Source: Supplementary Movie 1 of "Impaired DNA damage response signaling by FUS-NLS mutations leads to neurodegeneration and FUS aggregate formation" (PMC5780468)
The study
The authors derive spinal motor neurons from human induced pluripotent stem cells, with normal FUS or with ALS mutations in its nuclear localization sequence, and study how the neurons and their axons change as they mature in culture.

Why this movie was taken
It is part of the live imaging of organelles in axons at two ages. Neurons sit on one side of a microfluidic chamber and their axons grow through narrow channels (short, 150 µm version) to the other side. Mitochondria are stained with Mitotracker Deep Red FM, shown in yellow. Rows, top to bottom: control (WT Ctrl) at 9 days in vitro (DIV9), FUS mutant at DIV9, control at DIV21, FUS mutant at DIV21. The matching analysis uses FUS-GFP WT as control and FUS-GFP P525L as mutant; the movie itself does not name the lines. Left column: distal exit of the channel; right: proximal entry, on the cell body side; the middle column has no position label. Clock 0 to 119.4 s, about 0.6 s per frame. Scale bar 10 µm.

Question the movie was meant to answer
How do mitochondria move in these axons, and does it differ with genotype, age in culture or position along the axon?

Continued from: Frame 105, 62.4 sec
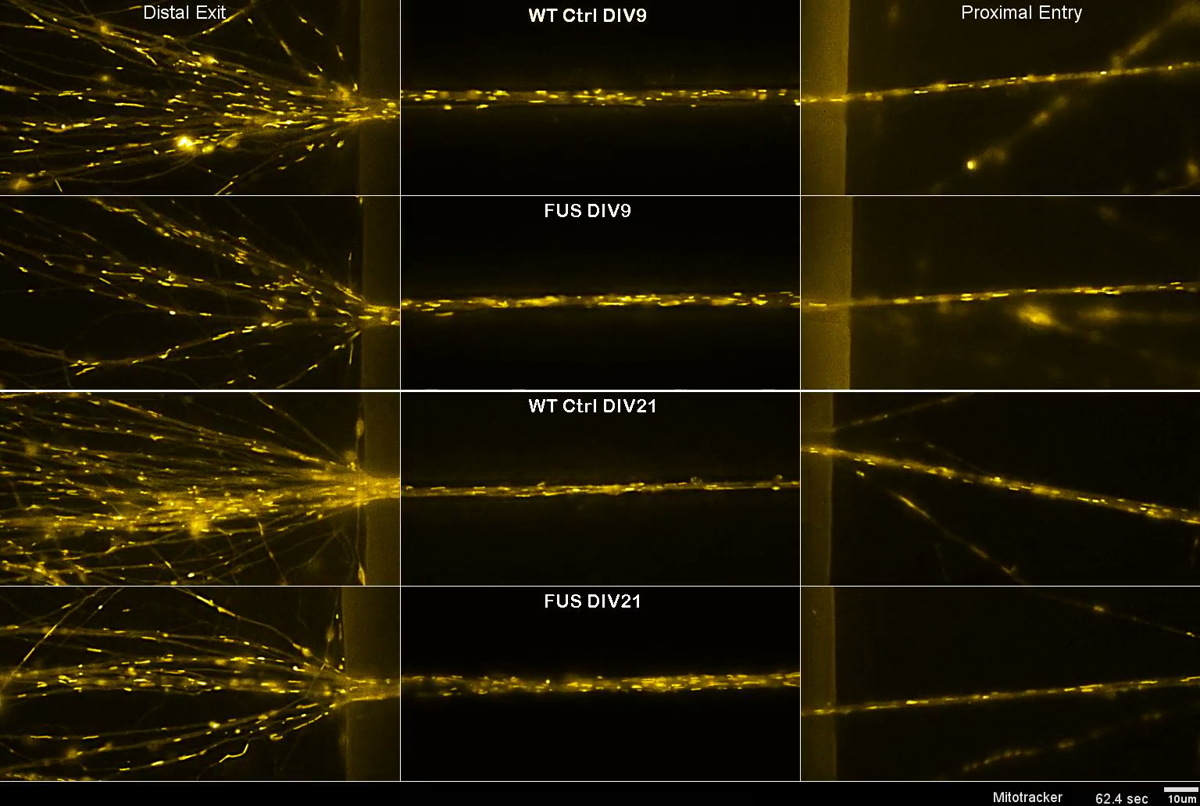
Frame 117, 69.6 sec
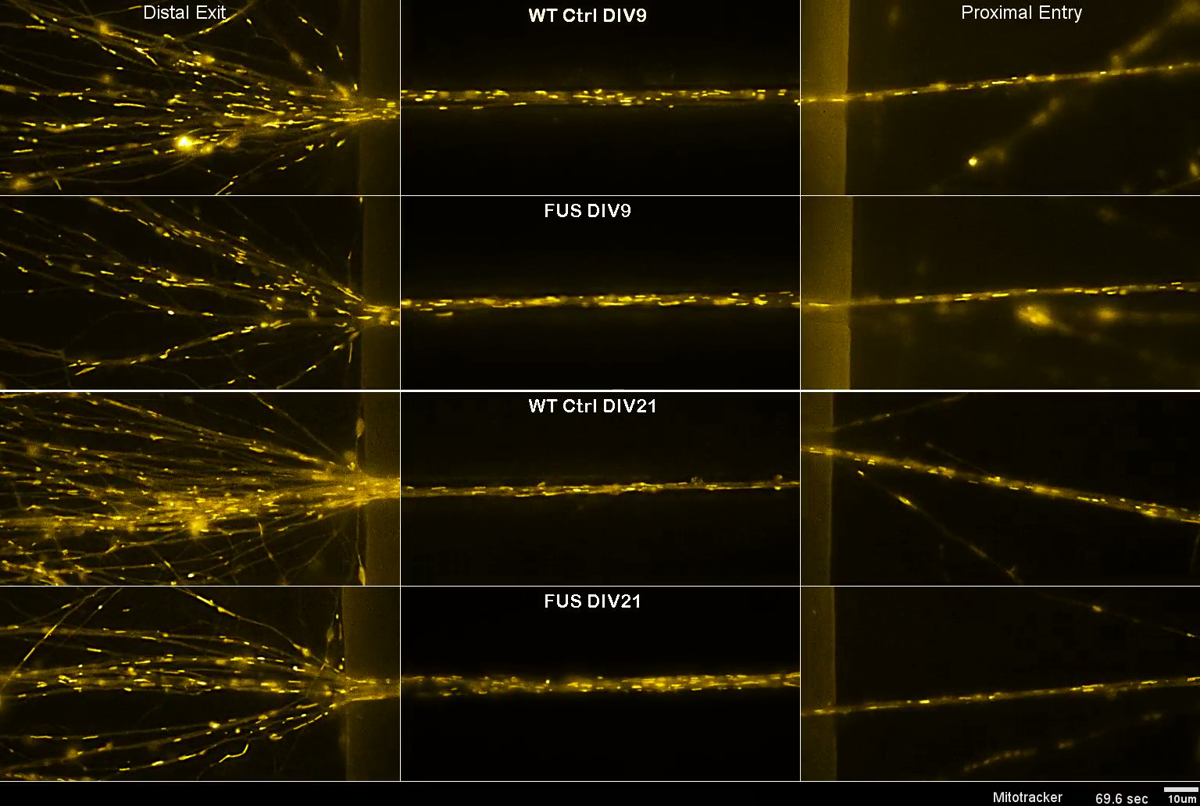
Mitochondria keep returning toward the soma in the control axons over these 7.2 seconds, while the DIV21 mutant's distal ones stay at rest. In the DIV9 control, one continues along the mid-channel edge at about 3 µm/s and another through the proximal entry at about 2 µm/s. Near the end, a mitochondrion in the DIV21 control's channel also sets off toward the soma side at about 3 µm/s, so transport in mature control axons is slow to be seen only because it is sparse.

The DIV9 mutant moves mitochondria both ways: one runs toward the channel through its proximal entry, and a distal one heads back at more than 2 µm/s. In the DIV21 mutant fan about 97% of mitochondria hold their places, against 84 to 90% elsewhere. Its proximal rod meanwhile creeps on at about 0.4 µm/s, which again places the loss distally.

The DIV9 control's bright body shifts by another 1 µm, a slow, repeated creep. The rod on the DIV21 control's side neurite stays within about 1.5 µm of its place, in a long pause.

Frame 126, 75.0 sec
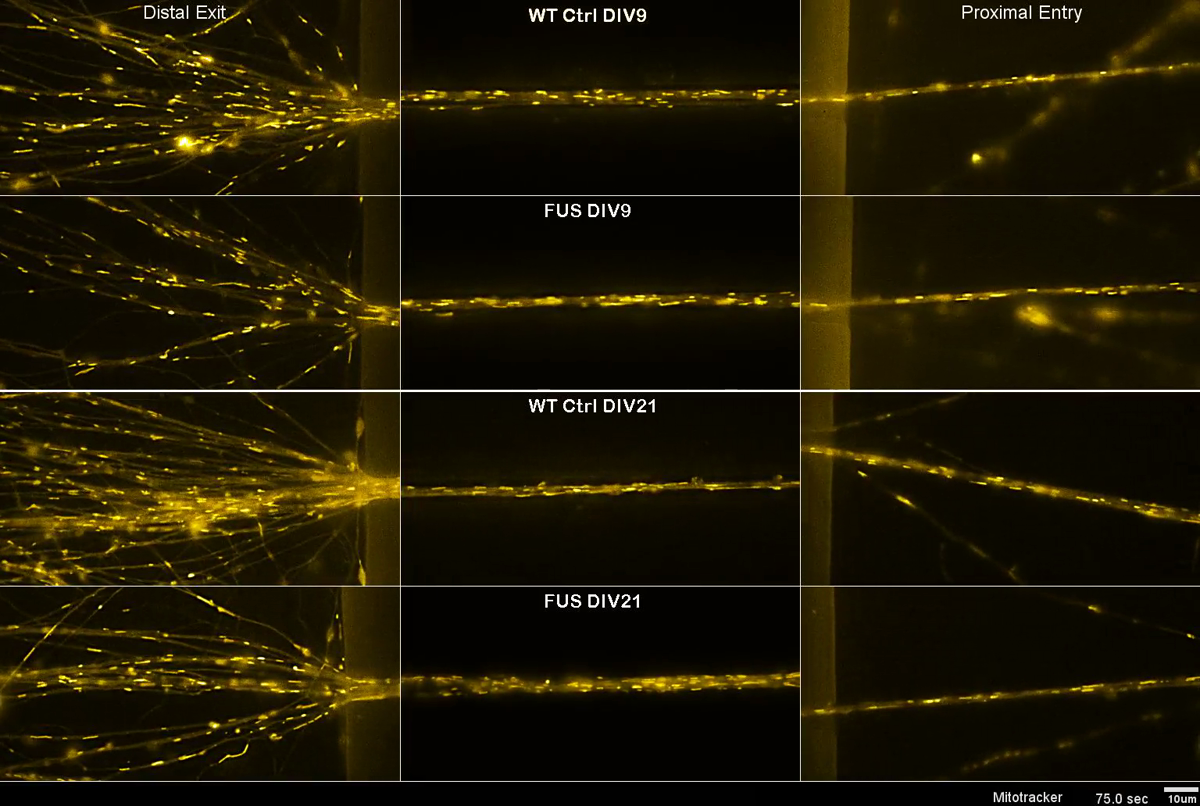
Long-range transport continues in the control axons of both ages over these 5.4 seconds. In the DIV21 control's channel a mitochondrion runs toward the soma side at about 3 µm/s, and in the DIV9 control one travels the same way through the proximal entry at about 2 µm/s. At the proximal end of the DIV9 control's channel, a bright mitochondrion about 6 µm long appears and starts in the opposite direction, distally, so neighbouring axons in one bundle carry mitochondria both ways. That is what kinesin and dynein working on the same uniformly oriented tracks would produce.

The DIV21 mutant's distal fan stays still, with about 98% of its mitochondria in place, although rods in its proximal bundle keep creeping away from the channel.

The bright body on the DIV9 control's proximal side neurite moves another 1 to 2 µm, roughly along the neurite, so slow, interrupted carriage remains possible, as does a remodelling neurite. The rod on the DIV21 control's side neurite remains stalled.

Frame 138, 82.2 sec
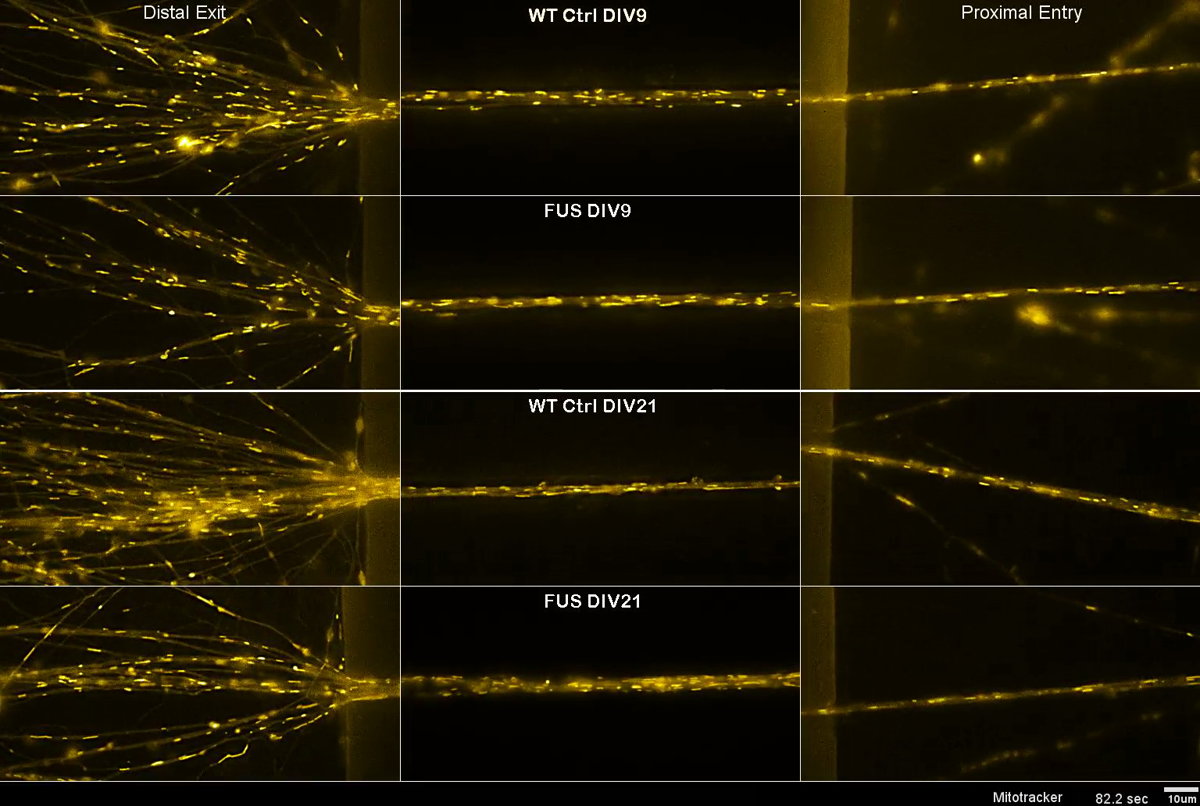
A single mitochondrion is delivered distally over these 7.2 seconds in the DIV9 control: the bright one at the edge of the mid-channel bundle travels about 14 µm away from the soma side, near 2 µm/s. It is whole, elongated and in line with its axon, as expected of cargo pulled along microtubules, probably by a kinesin. In the proximal entry another keeps moving the opposite way, and in the DIV21 control's channel one runs on toward the soma side at about 3 µm/s.

About 97% of the DIV21 mutant's distal mitochondria hold their places, the highest share of the four fans. The curved one keeps its bends after 82 seconds, with its ends shifting by only a few tenths of a µm, which favours anchoring over a brief pause, though the movie does not identify the tether.

The bright body on the DIV9 control's proximal neurite nearly stops. The rod on the DIV21 control's side neurite fades close to the same place; it has dimmed and recovered before, so focus is the likelier cause than departure or depolarization.

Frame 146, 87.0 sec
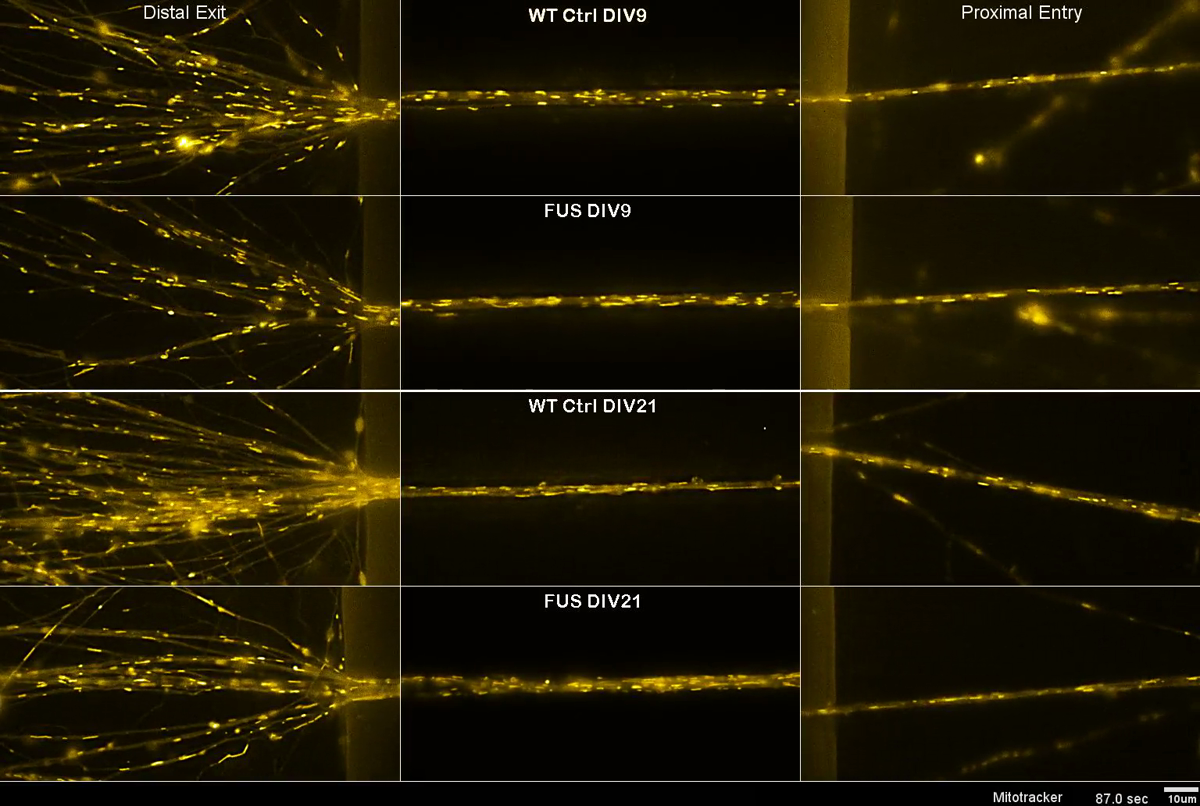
Transport pauses without ending in the DIV9 control: its bright mid-channel mitochondrion runs about 6 µm farther distally and then slows almost to a halt beside docked neighbours. A stop like this could be motor release, brief tethering or opposing dynein; the movie shows only position. In the proximal entry of the same culture another mitochondrion accelerates toward the soma, to about 4 µm/s.

The mature mutant shows that its motors work near the soma. In its proximal bundle a small cargo runs toward the channel at about 5 µm/s, across docked and creeping rods. In its distal fan, by contrast, about 98% of mitochondria stay in place, including the curved one.

The rod on the DIV21 control's proximal side neurite brightens again at nearly the same place. This supports a focus change as the cause of its dimming and shows that it neither left nor permanently lost its label. The bright body on the DIV9 control's proximal neurite shifts by less than 1 µm.

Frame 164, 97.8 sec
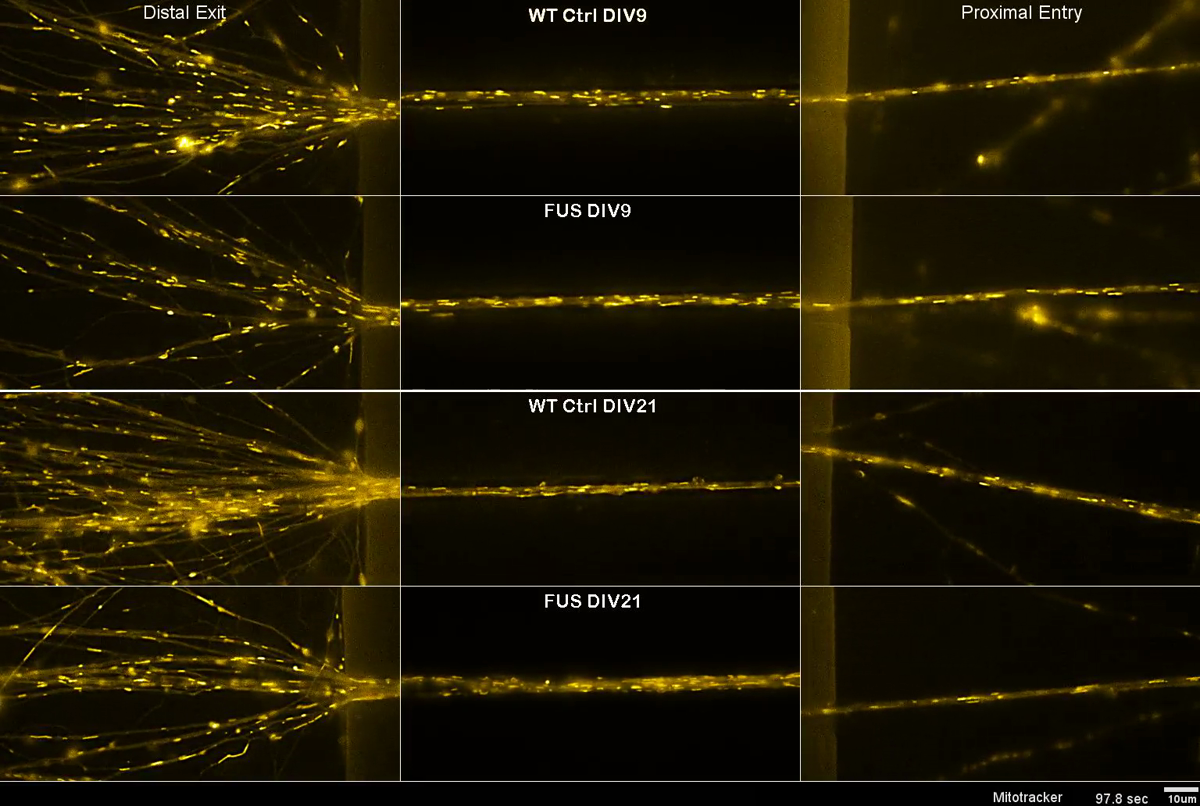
The distal-going mitochondrion in the DIV9 control restarts after a pause of several seconds and covers about 16 µm in this interval, in the same direction as before. Resuming the same way suggests that the kinesin-type motors stayed attached or re-engaged. The DIV9 mutant's channel also delivers cargo distally, one mitochondrion at nearly 6 µm/s.

The mature mutant still sends mitochondria outward part of the way. In its channel one runs distally at about 1.4 µm/s, and in its proximal bundle a small cargo finishes a rapid run toward the channel. Its distal fan remains the exception: about 95% of mitochondria hold their places over 10.8 seconds, against 78 to 87% in the other fans. Transport that works upstream but fails distally argues against a general loss of motors or tracks and for a local defect, or local over-anchoring, near the axon ends.

The rod on the DIV21 control's side neurite dims again while staying within about 1 µm; focus is likelier than lost membrane potential, given its earlier recoveries. The DIV9 control's bright body barely advances.

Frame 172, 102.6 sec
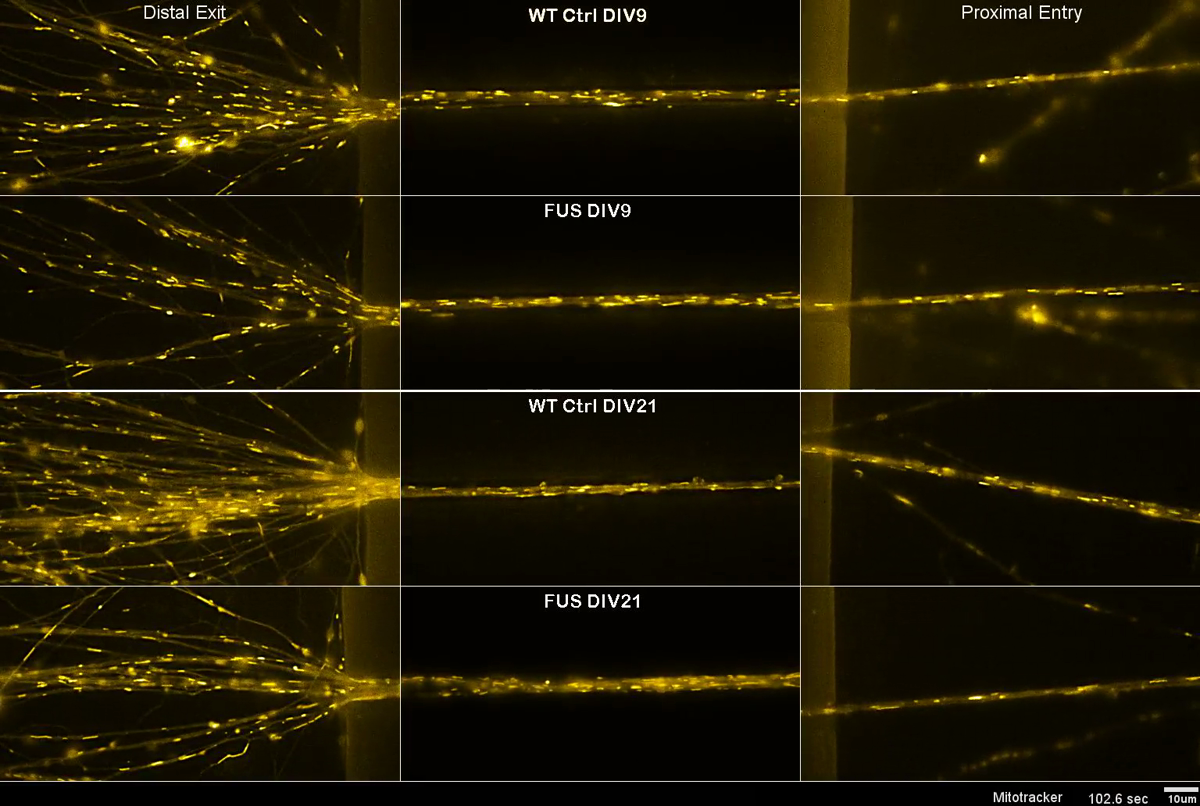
Anterograde delivery continues in the young control over these 4.8 seconds. The bright rod that becomes conspicuous at the edge of its mid-channel bundle is the mitochondrion followed since 75 seconds: it runs another 13 µm or so distally, near 3 µm/s, and passes alongside docked ones without merging. Its direction is therefore clear, and nothing suggests fusion.

The DIV21 mutant moves mitochondria upstream of its axon ends. One keeps running distally in the channel at about 1.4 µm/s, and another small cargo runs toward the channel through the proximal entry at about 5 µm/s. In its distal fan about 97% stay in place, against roughly 90% in the other three fans, so what leaves the soma side does not show up as movement at the far end.

The rod on the DIV21 control's side neurite regains signal early, at nearly the same place. So quick a recovery again favours focus over lost membrane potential. The DIV9 control's bright body shifts by less than 1 µm.

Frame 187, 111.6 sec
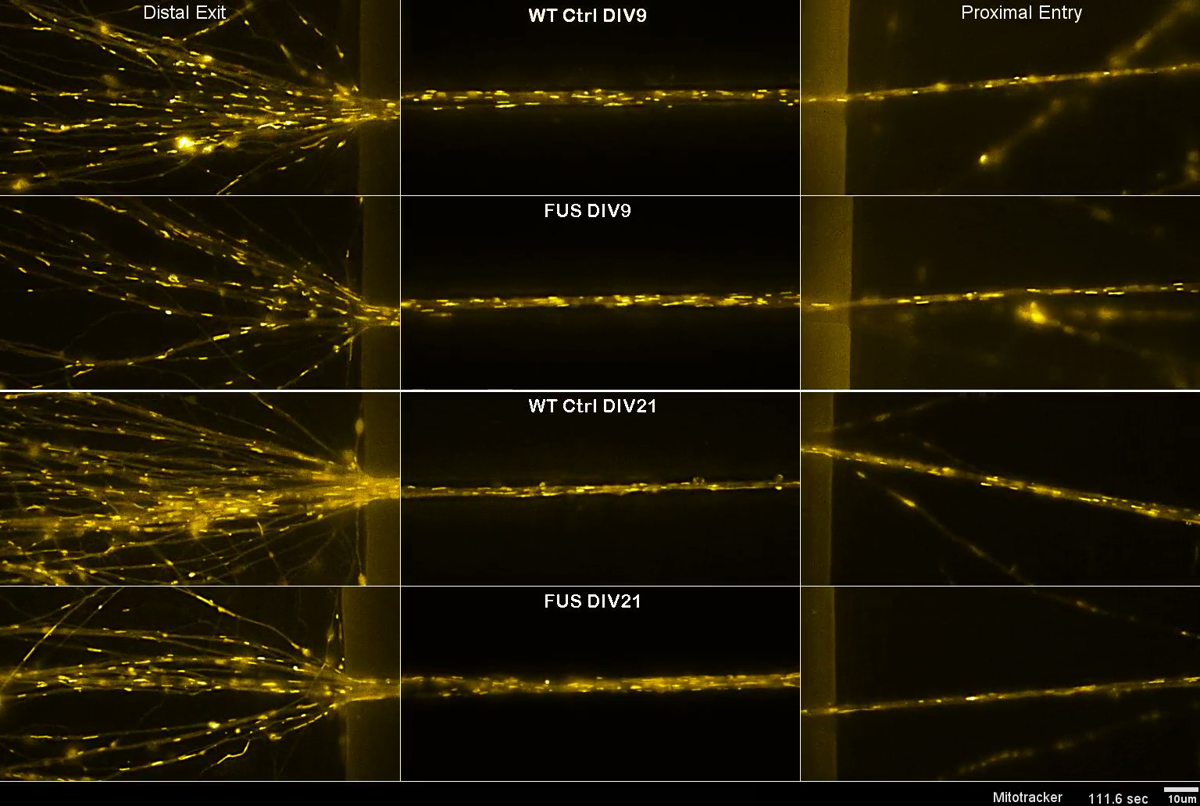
The young control's distal-going mitochondrion makes its longest run, more than 30 µm in these 9 seconds, between 3 and 4 µm/s. Steady runs of about 1 µm/s are reported in other neurons [PMC5084152], so this is fast carriage, with the motors seldom letting go. The DIV9 mutant matches it for a few seconds: a mitochondrion in its channel covers about 12 µm distally at 3 to 4 µm/s, so young mutant axons can drive mitochondria outward just as fast.

In the mature mutant, a channel mitochondrion ends its slow distal run, and about 96% of the mitochondria in the distal fan keep their places, against 81 to 87% in the other fans. The same-age control shows that this much stillness is not simply ageing in culture.

The DIV21 control's side-neurite rod lies about 1–2 µm farther from the channel mouth. A weaker spot nearer the channel shifts similarly, so slight neurite movement is as plausible as renewed dynein transport. The DIV9 control's bright body barely advances.

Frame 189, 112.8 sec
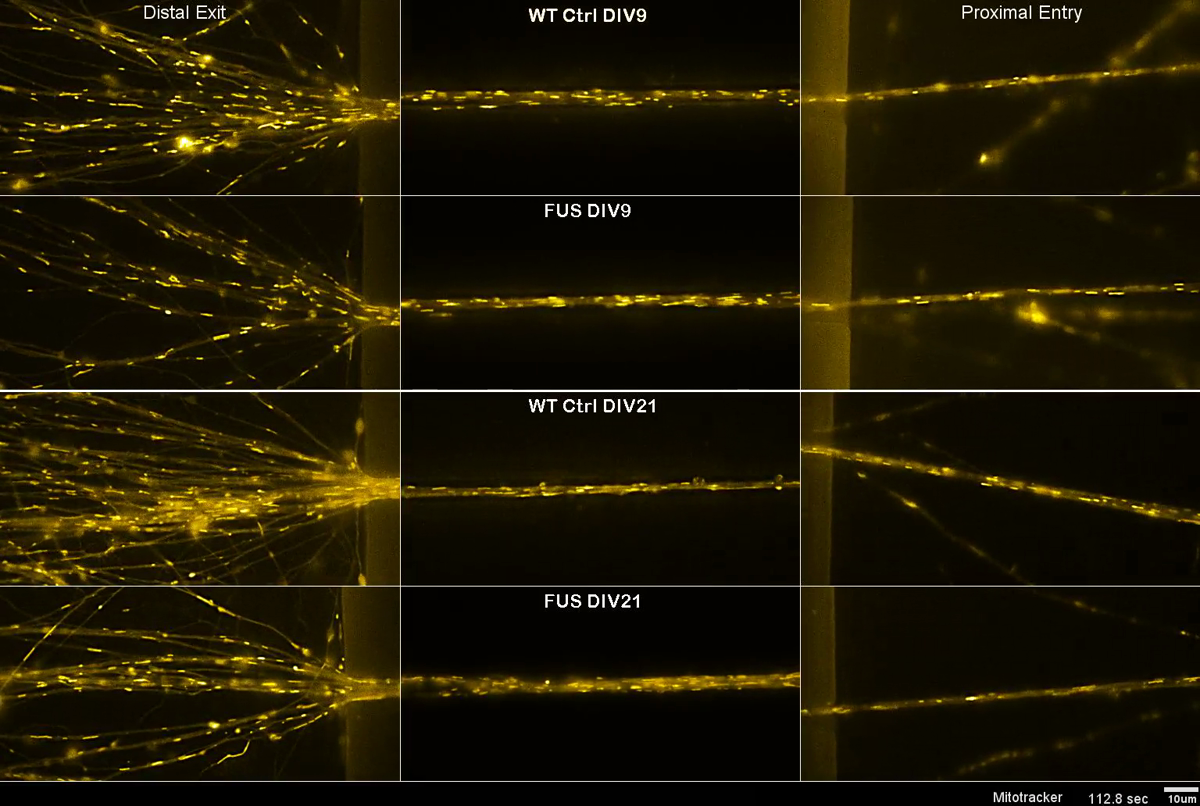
The distal-going mitochondrion in the DIV9 control is still in full run: in these 1.2 seconds it moves nearly 5 µm farther along the mid-channel edge, about 4 µm/s, while the docked ones beside it do not move. It can therefore be told apart from drift of the bundle, and it remains motor-driven.

Elsewhere nearly all mitochondria keep their places. A cargo at 1 µm/s would advance only about 1.2 µm, so in the other bundles and fans this stillness fits slow carriage and pausing as well as docking. In the distal fans, the DIV21 control's oval body, the DIV21 mutant's curved mitochondrion and the isolated rods of the DIV9 mutant all stay fixed. The rod on the DIV21 control's proximal side neurite makes no step that can be told from wobble.

